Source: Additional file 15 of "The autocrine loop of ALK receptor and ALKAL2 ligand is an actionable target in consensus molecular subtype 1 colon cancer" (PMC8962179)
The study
The authors ask whether the receptor tyrosine kinase ALK matters in different molecular subtypes of human colorectal cancer, using cell lines, 3D spheroids, patient-derived organoids and mouse xenografts, with ALK inhibitors such as crizotinib.

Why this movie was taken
It is one of six IncuCyte live-imaging movies (Additional files 10-15) of colon cancer cells, most likely LoVo (subtype CMS1), grown in suspension over 0.6% agar in 96-well plates. Single panel: bright field in grey with green fluorescence overlaid. The green dye, added at seeding, is either Cytotox Green (cells with damaged membranes) or Caspase-3/7 Green (apoptotic cells); the files do not say which. It is also not stated whether this well is an untreated control or received crizotinib (50-1000 nM were used). The printed clock runs from 0 to 7 d 16 h, with frames probably about 4 h apart. Field 1.75 x 1.29 mm; scale bar 400 µm.

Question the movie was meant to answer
How do the size and shape of the cell aggregates and the green signal behave over time in this culture condition?

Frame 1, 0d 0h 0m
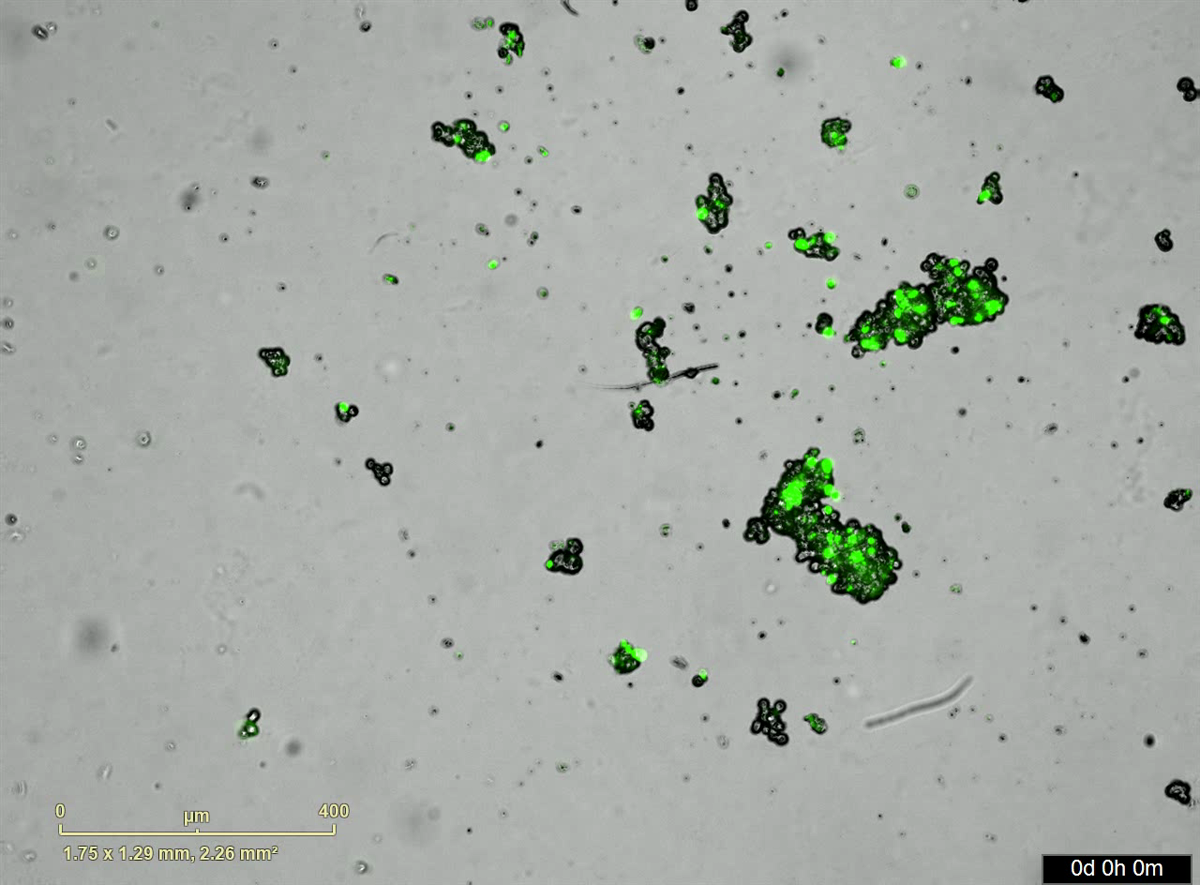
These are human colon cancer cells, probably LoVo, kept over agar that offers almost nothing to grip. Normal gut epithelium dies when it loses its matrix (anoikis). Carcinoma cells can often evade this by holding on to each other, since E-cadherin junctions and kinase signalling through AKT and ERK support survival, and actomyosin tension can pull a loose clump into a compact spheroid. The study asks whether ALK supplies part of that survival signal, but this well may be untreated or on crizotinib, so its behaviour alone cannot settle the point.

At the start the cells are already partly aggregated, probably through incomplete dissociation or early collisions. Two elongated aggregates, roughly 250-300 µm long, sit among clusters of a few to a dozen or so cells. Their knobbly edges, with individual round cells still distinct, show that they have not compacted.

Death is already present: dye-positive cells are scattered through both large aggregates and many small clusters, and some lie alone. Whether the dye reports leaky membranes or active caspase-3/7, signal this early probably reflects damage from detachment and handling, so it is the baseline for judging later death. Many cells at the aggregate rims are unlabelled and probably alive, the likely source of any growth.

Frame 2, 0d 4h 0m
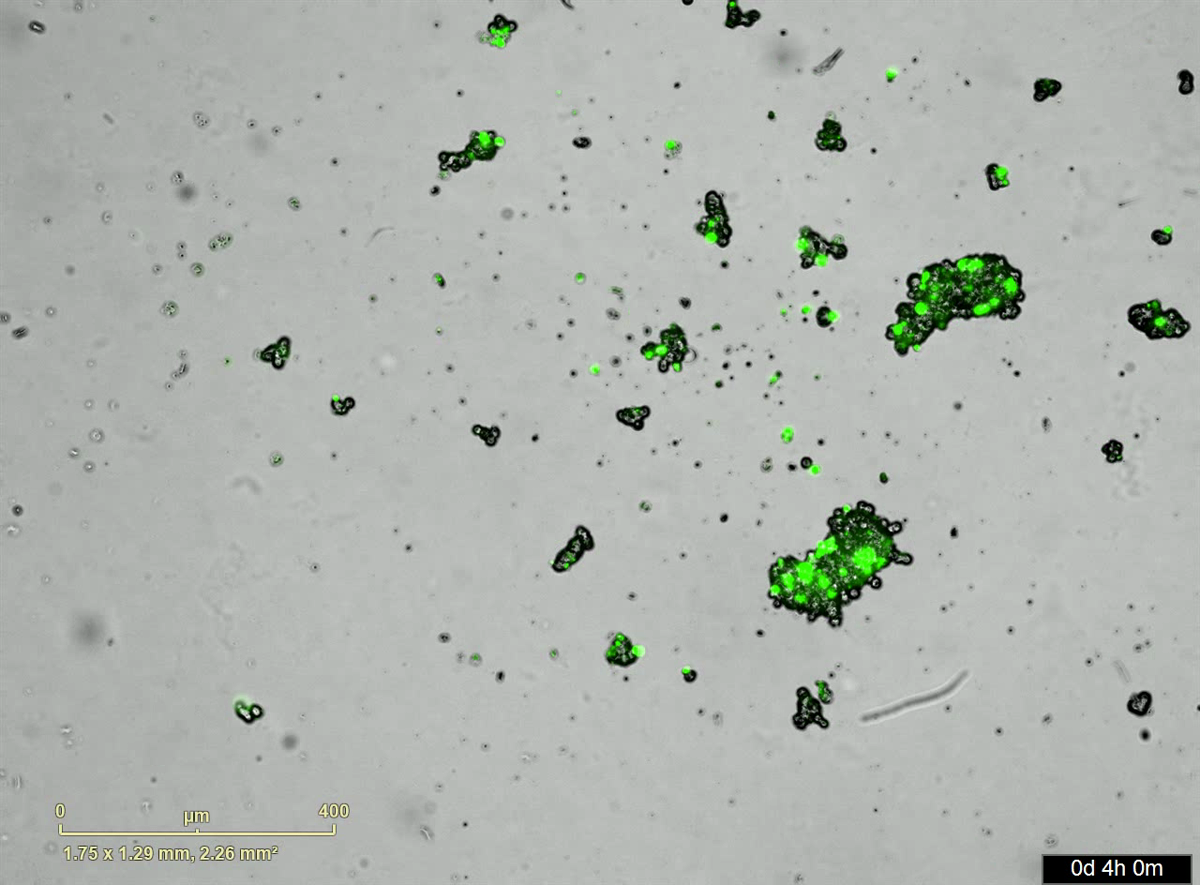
The aggregates are beginning to tighten, as loosely joined cells pull into closer contact. Both large aggregates shorten from about 260 to 225 µm, and the upper one loses the cleft between its lobes, but both stay bent or notched, so they are folding up rather than already rounding. A straggling chain nearby has drawn into a clump, from about 120 to 70 µm long. Proliferation could hardly do this in 4 h. More likely, new cadherin contacts and cortical actomyosin tension are reducing exposed surface, though the aggregates have also shifted and turned on the non-adhesive agar, so part of the shape change may be a different view or passive folding.

Compaction is far from complete, because round cells still project from the rims. Most small clusters have drifted or reoriented without obvious growth, and a few now lie closer to neighbours.

Dye-positive cells remain patchy within the large aggregates, with no clear wave of new death. Many rim cells are still unlabelled, so early dye uptake or caspase activity has not stopped the aggregates from holding together.

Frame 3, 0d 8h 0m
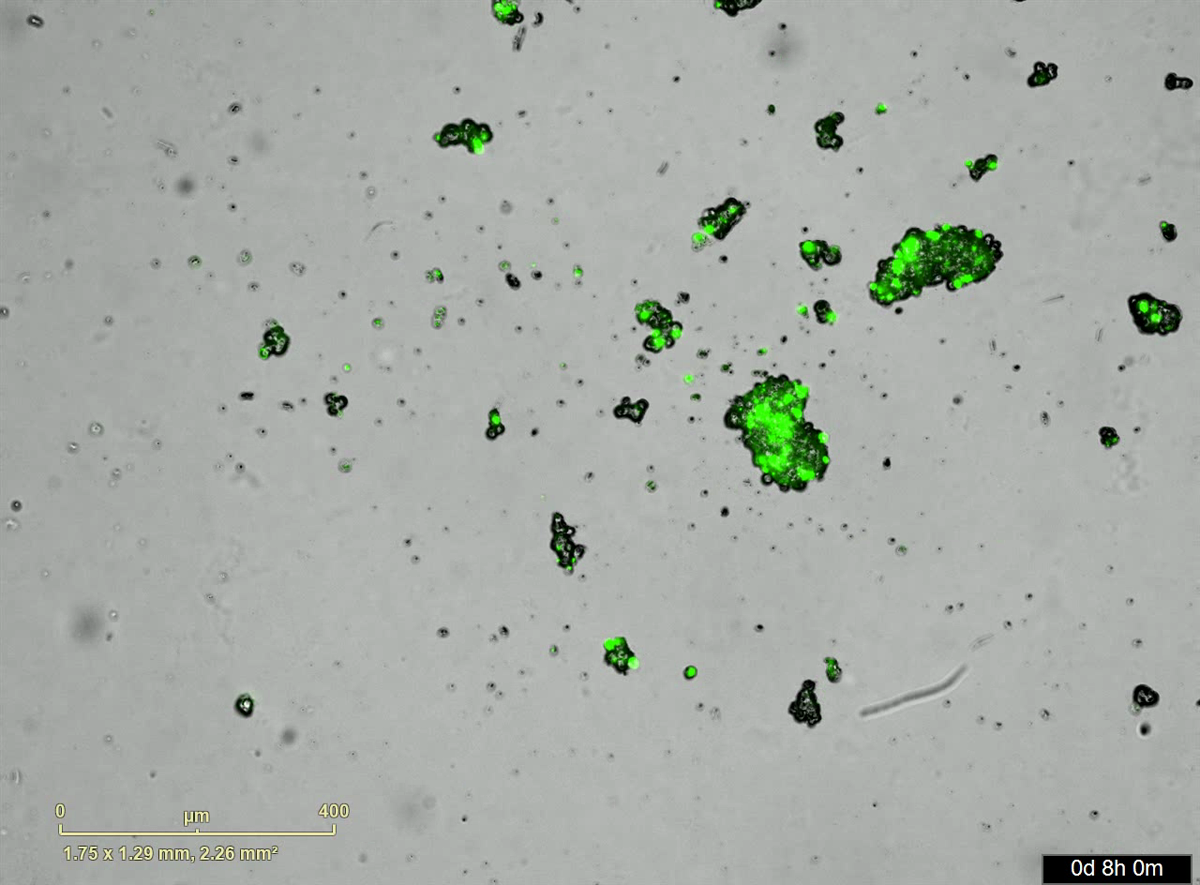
The large aggregates keep tightening, probably as junctions spread between neighbouring cells and cortical tension draws outlying cells in. The lower one is shorter, about 185 µm against roughly 225 µm, and fewer round cells stick out from its rim. The upper one has a smoother edge and shortens less, from about 225 to 205 µm. Both are still bent or notched, so neither has rounded up yet.

The lower aggregate has also turned and moved about 200 µm, probably rolling or drifting passively because the agar offers no anchorage. It now covers the spot where several loose cells, some dye-positive, lay before; it may have captured them, or simply be hiding them.

Dye-positive cells now form a confluent patch in its middle. That could be new death, but crowding and rotation would also stack labelled cells together. The small clusters show no matching rise, and their shapes change without consistent compaction.

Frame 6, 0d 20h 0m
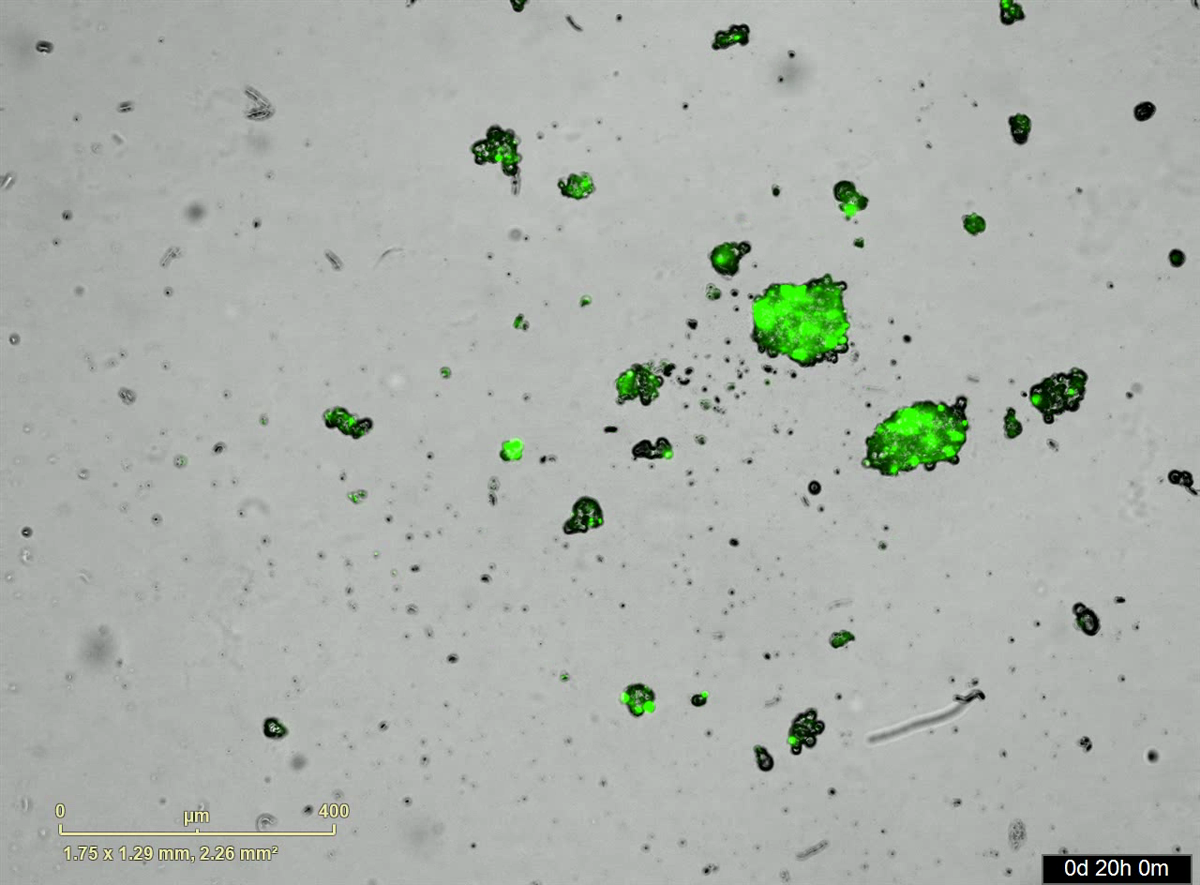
The two large aggregates finish most of their folding into compact bodies, probably as cadherin junctions spread and cortical tension closes the remaining clefts. The elongated one loses its bend by 12 h and shortens from about 215 to 165 µm. The bean-shaped one closes its notch by 16 h and now spans about 140 µm. Their outlines shrink, so any division is not yet outpacing compaction. A small cluster touches the bean-shaped aggregate at 12 h and is no longer distinct by 16 h, so it was probably absorbed. Several small clusters also tighten, though others stay knobbly.

Dye signal now spreads across most of the bean-shaped aggregate and rises in the other. Denser stacking would brighten the same labelled cells, but the breadth of the increase makes some new death likely. This could be delayed anoikis, handling damage or, if crizotinib is present, drug-induced death. Many rim cells remain unlabelled, and some still protrude at 20 h, so cohesion is incomplete.

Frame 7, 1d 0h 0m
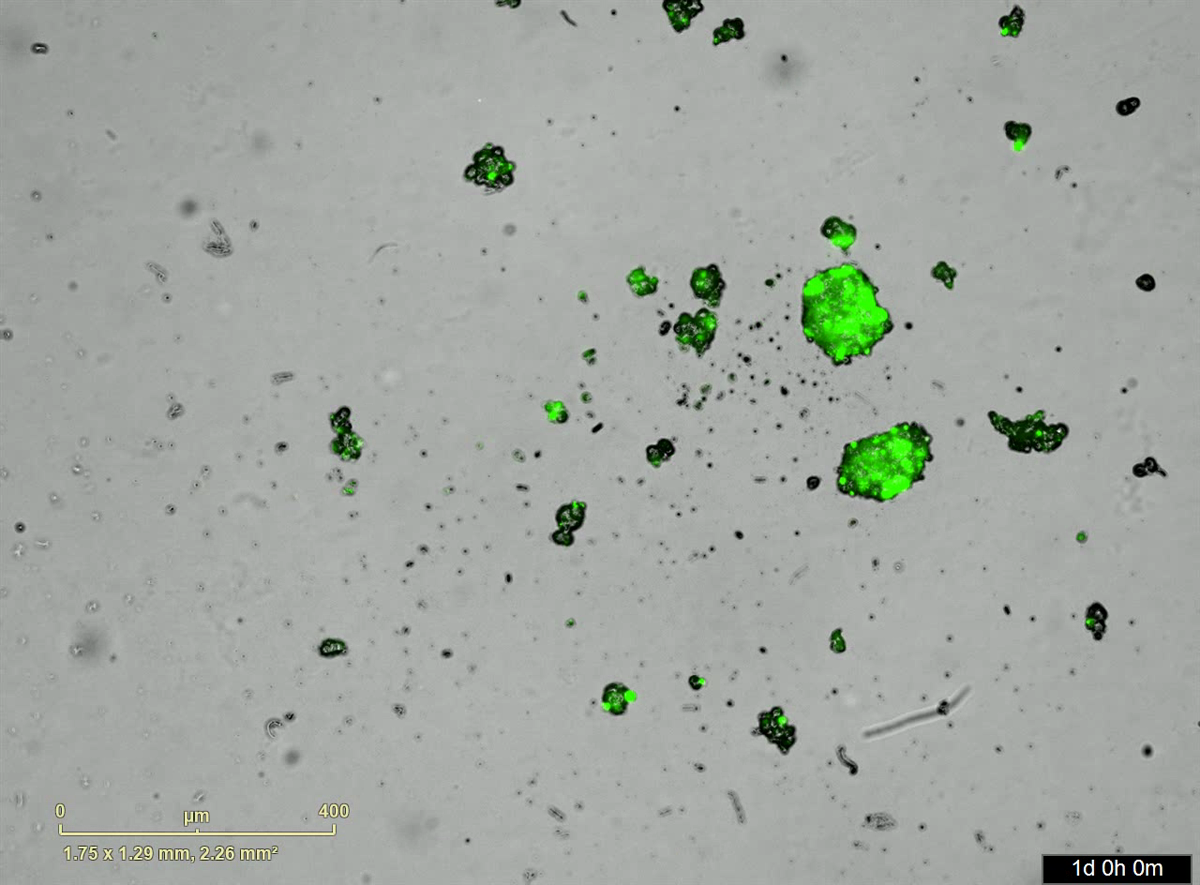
The aggregates are now assembling mainly by capture: clusters drift together over the non-adhesive agar, meet, and probably join through new cadherin contacts. Beside the elongated aggregate, a knobbly cluster now carries a long arm where a small, weakly dye-positive clump lay just apart from it at 20 h, so the two have probably joined without yet rounding up. Another small cluster has come almost up against the bean-shaped aggregate, and others have also gathered nearby. This movement is probably passive settling or fluid drift, not migration.

The two large aggregates change much less. The elongated one loses its projecting chain of cells, either pulled in by cortical tension or hidden by rotation. Neither body clearly grows, so net proliferation is still not evident.

Dye signal is nearly confluent in the bean-shaped aggregate and somewhat broader in the other, consistent with continuing death, although turning has moved the bright patches. The elongated aggregate and several small clusters still have many unlabelled rim cells.

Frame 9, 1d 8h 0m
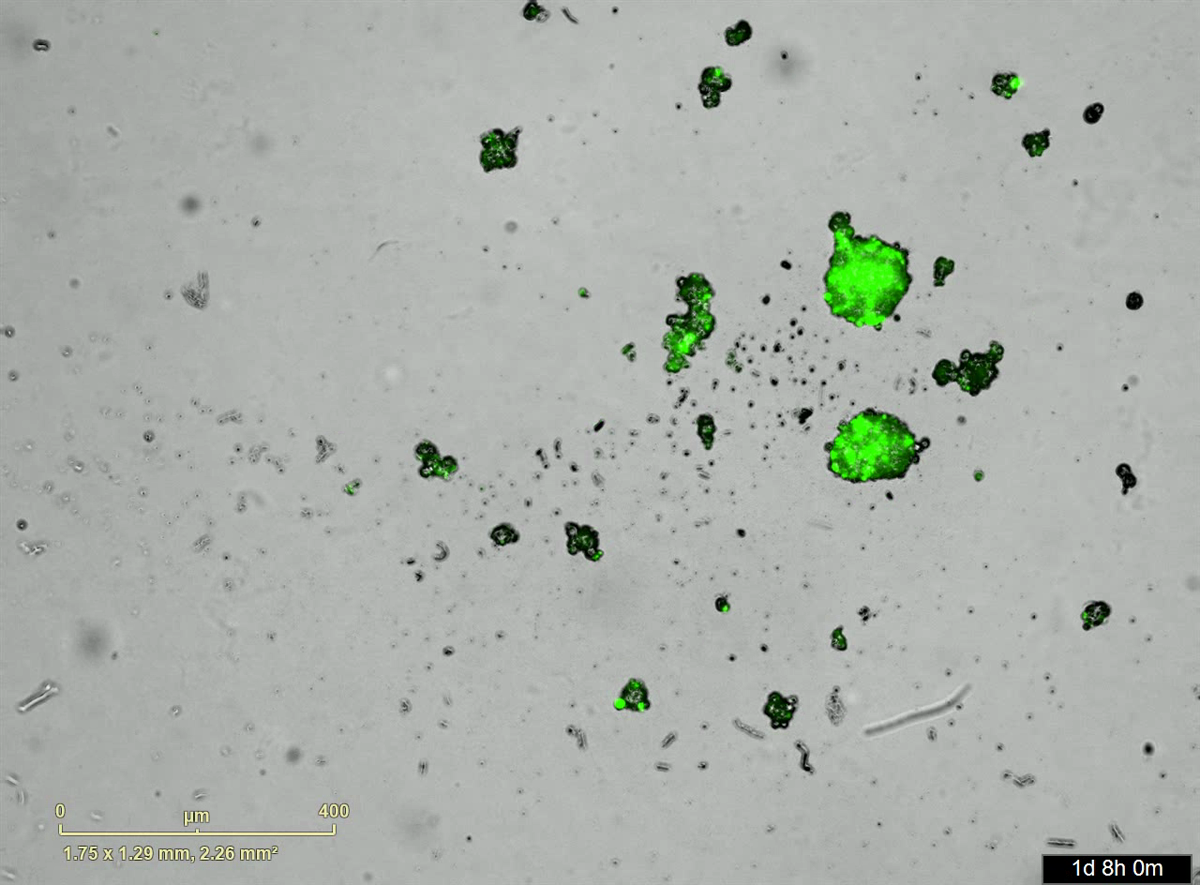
Aggregates keep assembling by capture, but joining now outpaces compaction. The small cluster beside the bean-shaped aggregate meets it by 1d 4h, dye-positive side first, and is still a necked bud at 1d 8h. Dying cells can evidently adhere, but they probably lack the actomyosin tension to pull the bud in. Three clusters to one side, one of them strongly dye-positive, also come together and by 1d 8h form a knobbly chain about 155 µm long. The cluster with the long arm pulls or folds it in by 1d 4h, shortening from about 120 to 105 µm, but at 1d 8h it is about 115 µm long again with a lobe at each end, so it turns and refolds without compacting.

The elongated aggregate looks rounder, partly because it has turned, and a few unlabelled cells now project from its rim, perhaps newly caught. Neither large body grows; the bean-shaped one may be slightly smaller apart from its bud. Its dye signal stays nearly confluent, while many small clusters remain mostly unlabelled, so death is still concentrated in the large aggregates rather than spreading evenly.

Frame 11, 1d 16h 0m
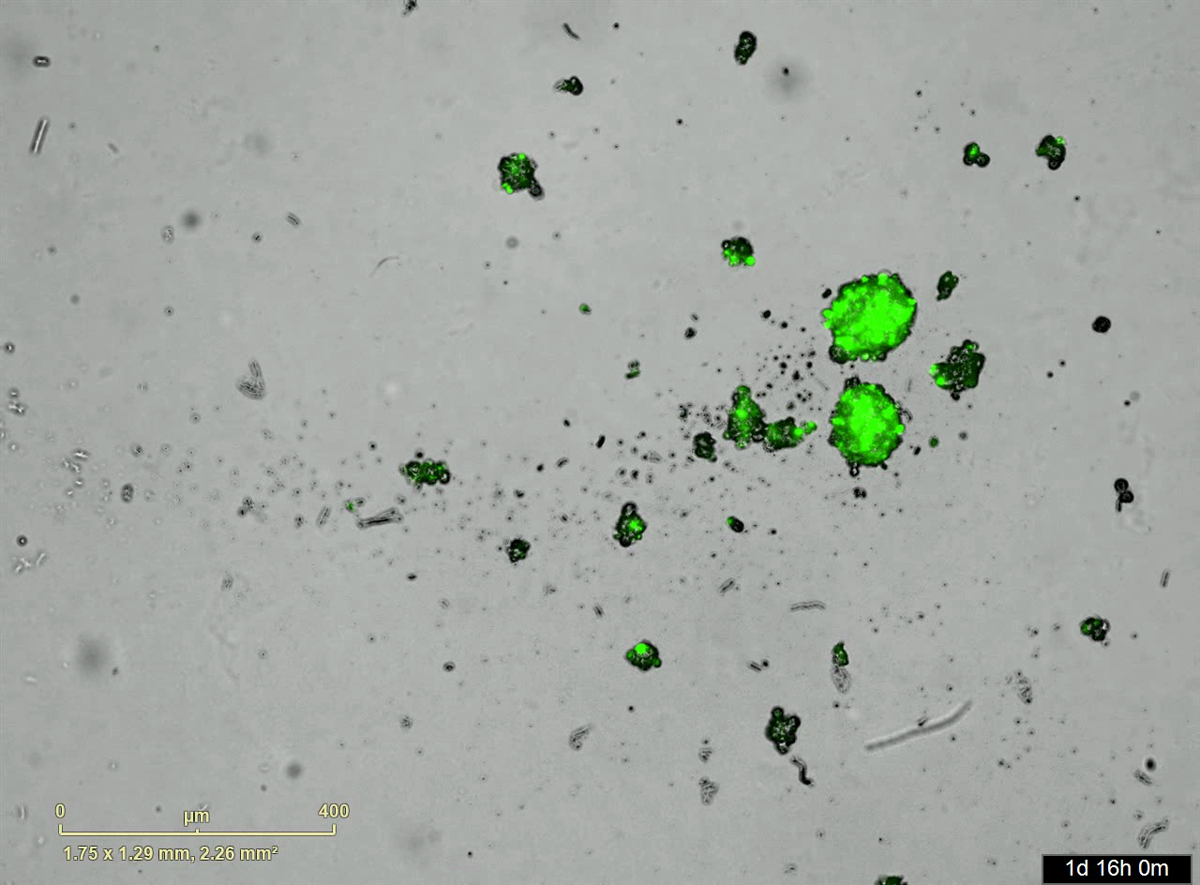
The aggregates are gathering toward one another faster than they are compacting. The two large bodies close most of the gap between them, from about 120 to 30 µm and mainly after 1d 12h, and the chain of three clusters travels some 165 µm to lie beside the elongated aggregate. Whole clumps moving this far on non-adhesive agar, with nothing to pull on, suggests rolling or drift into a shallow low point rather than migration.

Junctions and cortical tension probably still remodel shape locally. The armed cluster becomes a knobbly oval, and the bud on the bean-shaped aggregate shortens; what remains may be the unlabelled lobe now at its opposite edge, after rotation. The chain, however, keeps a waist and a dye-positive tip.

Bright dye-positive cells now appear in several small clusters that were mostly dim, so death is no longer so confined to the large bodies, although rotation could expose some hidden cells. Unlabelled rim cells persist on the elongated aggregate, which has turned without clearly growing.

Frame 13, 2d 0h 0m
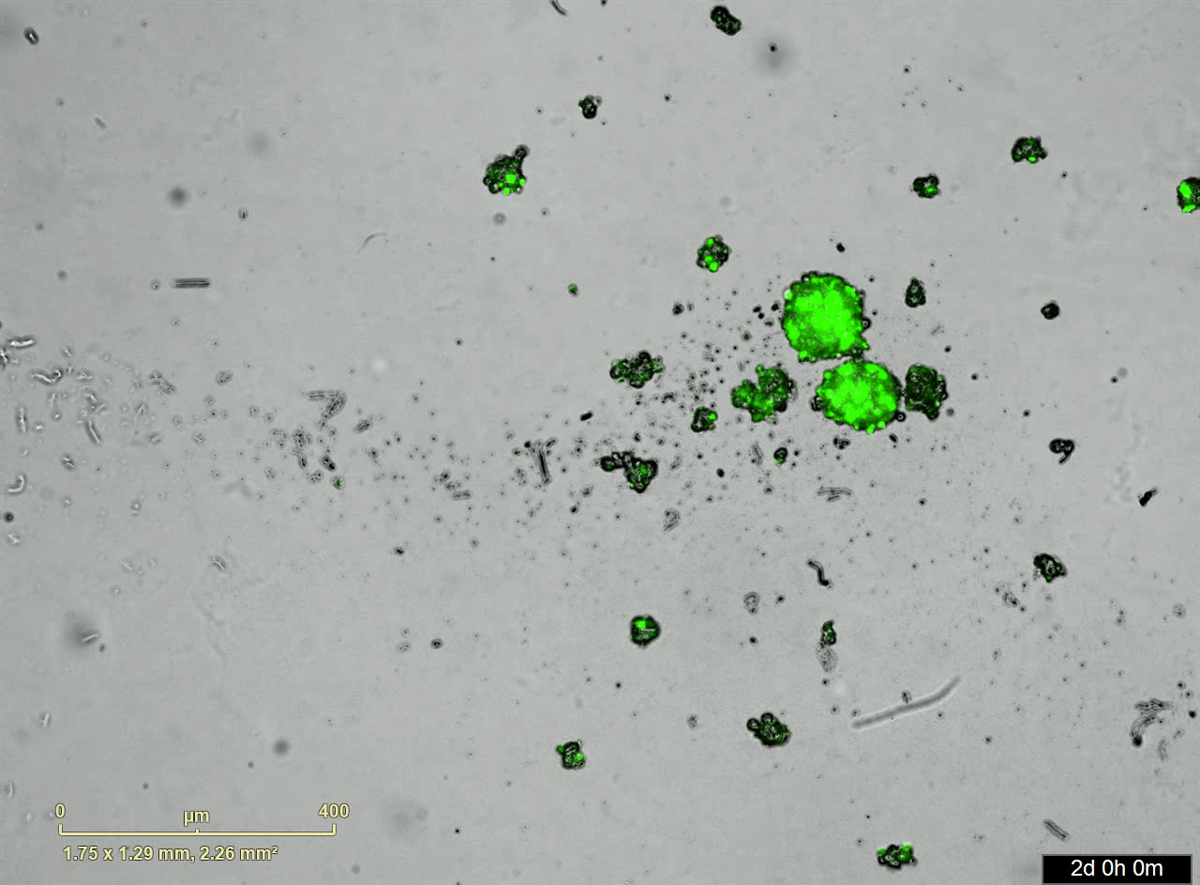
The aggregates have now met, but meeting is not yet fusion. By 1d 20h the bean-shaped body touches the elongated one through a small tag of cells. At 2d 0h they still share only a narrow bridge with a deep cleft, and the armed cluster has come up against the elongated aggregate's other side. Living aggregates usually widen such contacts as junctions spread and cortical tension pulls; many dye-positive cells probably cannot, though 4 h is early.

Smaller, dimmer clusters remodel better. The chain loses most of its waist by 1d 20h, shortening from about 130 to 95 µm, by contraction or folding. Two other clusters about 160 µm apart join by 1d 20h into a still-necked pair, and another travels over 300 µm toward the centre, supporting passive drift into a low point.

Neither large body grows, and dye signal remains nearly confluent in both. The armed cluster's bright side disappears, probably hidden by rotation rather than reflecting recovery.

